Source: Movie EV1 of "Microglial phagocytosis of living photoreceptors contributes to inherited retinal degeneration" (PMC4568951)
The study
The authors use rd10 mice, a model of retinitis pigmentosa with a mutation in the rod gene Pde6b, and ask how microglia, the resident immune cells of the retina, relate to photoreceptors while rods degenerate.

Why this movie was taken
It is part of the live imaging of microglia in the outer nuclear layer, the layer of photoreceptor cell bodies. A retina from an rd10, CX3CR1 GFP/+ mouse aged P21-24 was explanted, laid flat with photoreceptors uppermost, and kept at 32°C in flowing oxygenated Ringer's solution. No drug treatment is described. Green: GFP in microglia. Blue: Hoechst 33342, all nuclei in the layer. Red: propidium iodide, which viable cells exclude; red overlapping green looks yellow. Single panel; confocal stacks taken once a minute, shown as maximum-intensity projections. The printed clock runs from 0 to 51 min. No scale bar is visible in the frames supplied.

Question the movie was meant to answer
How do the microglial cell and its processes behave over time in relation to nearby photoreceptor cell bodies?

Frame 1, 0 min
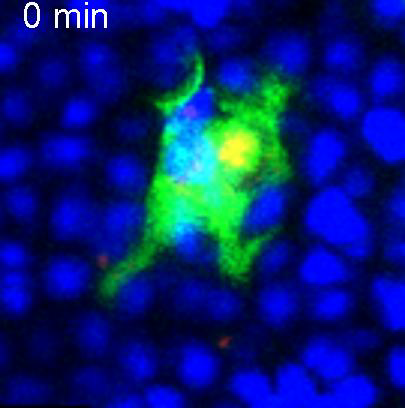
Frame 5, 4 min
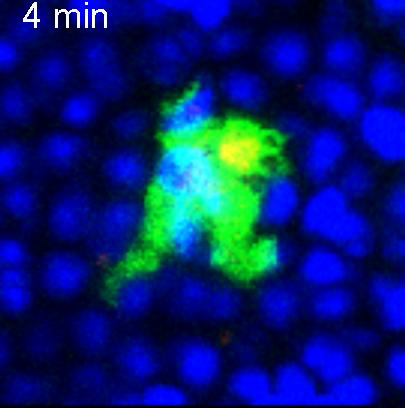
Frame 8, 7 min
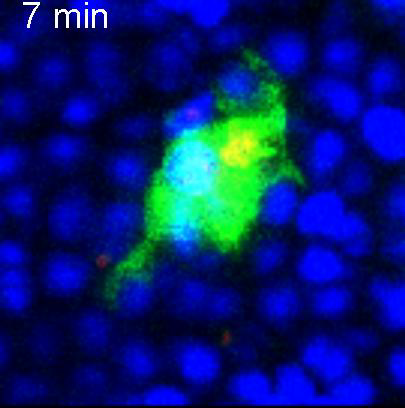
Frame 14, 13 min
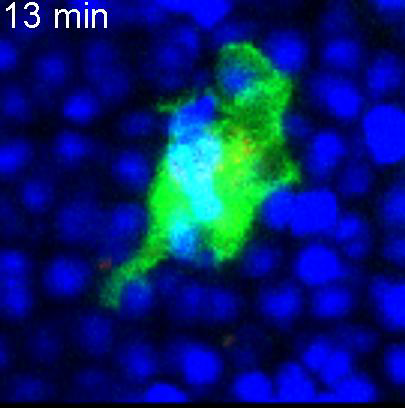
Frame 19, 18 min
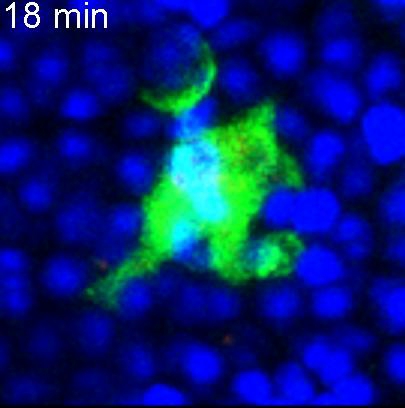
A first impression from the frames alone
Propidium iodide in the mass and in a nearby nucleus appears to rise and fall together. Seen: the small neck nucleus has a weak central propidium-iodide focus at 0-1 min and again at 4-7 min. It is weaker at 2 min and hard to see from 8 min. The mass is likewise strong at 1 min, weaker at 2 min and falls sharply between 7 and 9 min. Inference: two separate objects changing together suggests a shared cause, such as a shift of the imaged depth. Rapid digestion would affect only the mass. This weakens the earlier breakup reading. A speck outside the cell did not fade in step, but it may lie at another depth.

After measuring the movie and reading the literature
Two dead-cell dye signals flicker in step
In the first nine minutes of one movie, the dead-cell dye in a mass inside a microglial cell and in a small nucleus beside it mostly brighten and dim together, and the nuclear stain across the field tends to change the opposite way, which suggests, without proving, a shift in imaging depth rather than two biological events.

The test that would settle the cause, following the dye slice by slice, cannot be run on these projections. The synchrony is seen; its mechanism is inferred, from one pair of objects in one movie.

A microglial cell in a degenerating mouse retina holds a mass stained by propidium iodide, which marks leaky, dying cells. A small nucleus at its edge carries a weak focus of the same dye. The first reader suspected that they rise and fall together.

They do, in 7 of 8 steps over the first nine frames. Both peak at 1 min, drop at 2 min, are bright again at 7 min and collapse over 8-9 min (step r = 0.96). Removing the collapse and the trend leaves r = 0.88 (p = 0.008), though frame 2 has high leverage. Sideways drift is negligible; one outside speck and the cell's diffuse red do not follow, which argues against red gain. Bleaching cannot raise a signal.

Hoechst outside the cell steps opposite to the mass in 6 of 8 steps (r = -0.91, p = 0.005). Digestion inside one cell would not be expected to do that. Most of this change is overall brightness, which illumination could cause. The pattern of nuclei also tracks the mass, beyond the 95th but not the 99th percentile of shuffled orders. Averaged over three frames, that pattern changes most around the collapse, apart from the visible focus change at the end. I therefore favour a small depth shift, about 65% for the flicker.

Several results weaken this. Hoechst and the mass both decline overall before the collapse. Individual nuclei, GFP and sharpness show no excess relation. Single-step pattern change at the collapse is unremarkable. The neck nucleus keeps its Hoechst, and the mass never recovers its brightness. For the lasting loss, depth and real breakdown remain about equally open.

Other movies do not establish a rule. No second pair exists. EV3's fade opposes Hoechst in 5 of 7 steps (r = -0.88), but its pattern test fails; EV4 shows no link, and EV5's eleven spots do not flicker together.

In what I read, the paper does not report the synchrony. Figure 5A shows the fading mass unmarked; Figure 5C's legend calls such fading 'possibly' breakdown. Rapid loss of this dye inside microglia is reported in hippocampal slices (PMC3398896), so real breakdown is plausible. I file the flicker as a probable imaging artefact: a caution about dating this mass's breakdown from this movie, not evidence against the paper's account.

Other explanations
1. Intraphagosomal breakdown of the mass: about 50% that it contributes to the lasting loss, about 5% as cause of the flicker. For: the loss is permanent. Against: both signals rise again at frame 8 and a focus in a separate nucleus moves too.
2. Illumination or detector coupling (blue up as red falls): about 15%. For: the Hoechst change is mostly gain. Against: speck 1 and diffuse cell red do not follow, and nuclear pattern also changes.
3. Red gain alone: under 5%, for the same red controls.
4. Chance agreement of two short series: about 8%. The interval and objects were chosen after looking, frame 2 has high leverage, and p values are uncorrected.
5. Optical ghost of the mass: about 3%. The focus is compact and lies in its nucleus, and its ratio to the mass varies, but no test excludes a ghost.
6. Bleaching: under 2%; both signals rise at frames 2 and 8.

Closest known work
PMC4568951 (source, opened), the nearest: same system, PI fading in a microglial phagosome read as breakdown. It differs in having no paired object and no depth test in the passages read.
PMC4958518 (opened, keyword passages): same laboratory and method; engulfed rods gain PI inside phagosomes; no synchrony in the passages read.
PMC3398896 (opened, keyword passages): PI of an engulfed neuron vanishes within one 20-min interval in hippocampal slices, read as microglial elimination; so quick real loss is plausible. No paired object in the passages read.
PMC5943362 (search abstract only): keeping focus in time-lapse microscopy.
Left as new: only the paired flicker and its opposite Hoechst change in this movie, which I read as an imaging effect, not new biology.

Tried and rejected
Tests that did not support depth: Hoechst sharpness (r = -0.16, p = 0.71); individual nuclei (1 of 27); GFP co-variation; projection on the late focus-jump axis, which shows no clear early relation; main components of Hoechst change in frames 1-16 (r with the mass -0.34, 0.06, -0.57); Hoechst against specks in frames 1-9 (-0.07, -0.18) and 10-52 (0.10, 0.04). The two specks follow each other in frames 10-52 (r = 0.48), so shared red fluctuation is not unique to this pair. EV3 pattern test: 0.23 against a 95th percentile of 0.28, and its three-frame pattern change is a broad plateau over frames 5-12, although its single-step change at the fade (8.4 at frame 5) is its largest before frame 25. EV4 Hoechst: r = 0.06. Corrected from the first version: direction counts were misstated, the shared downward trend and several negative tests were omitted, and the depth probabilities were too high.

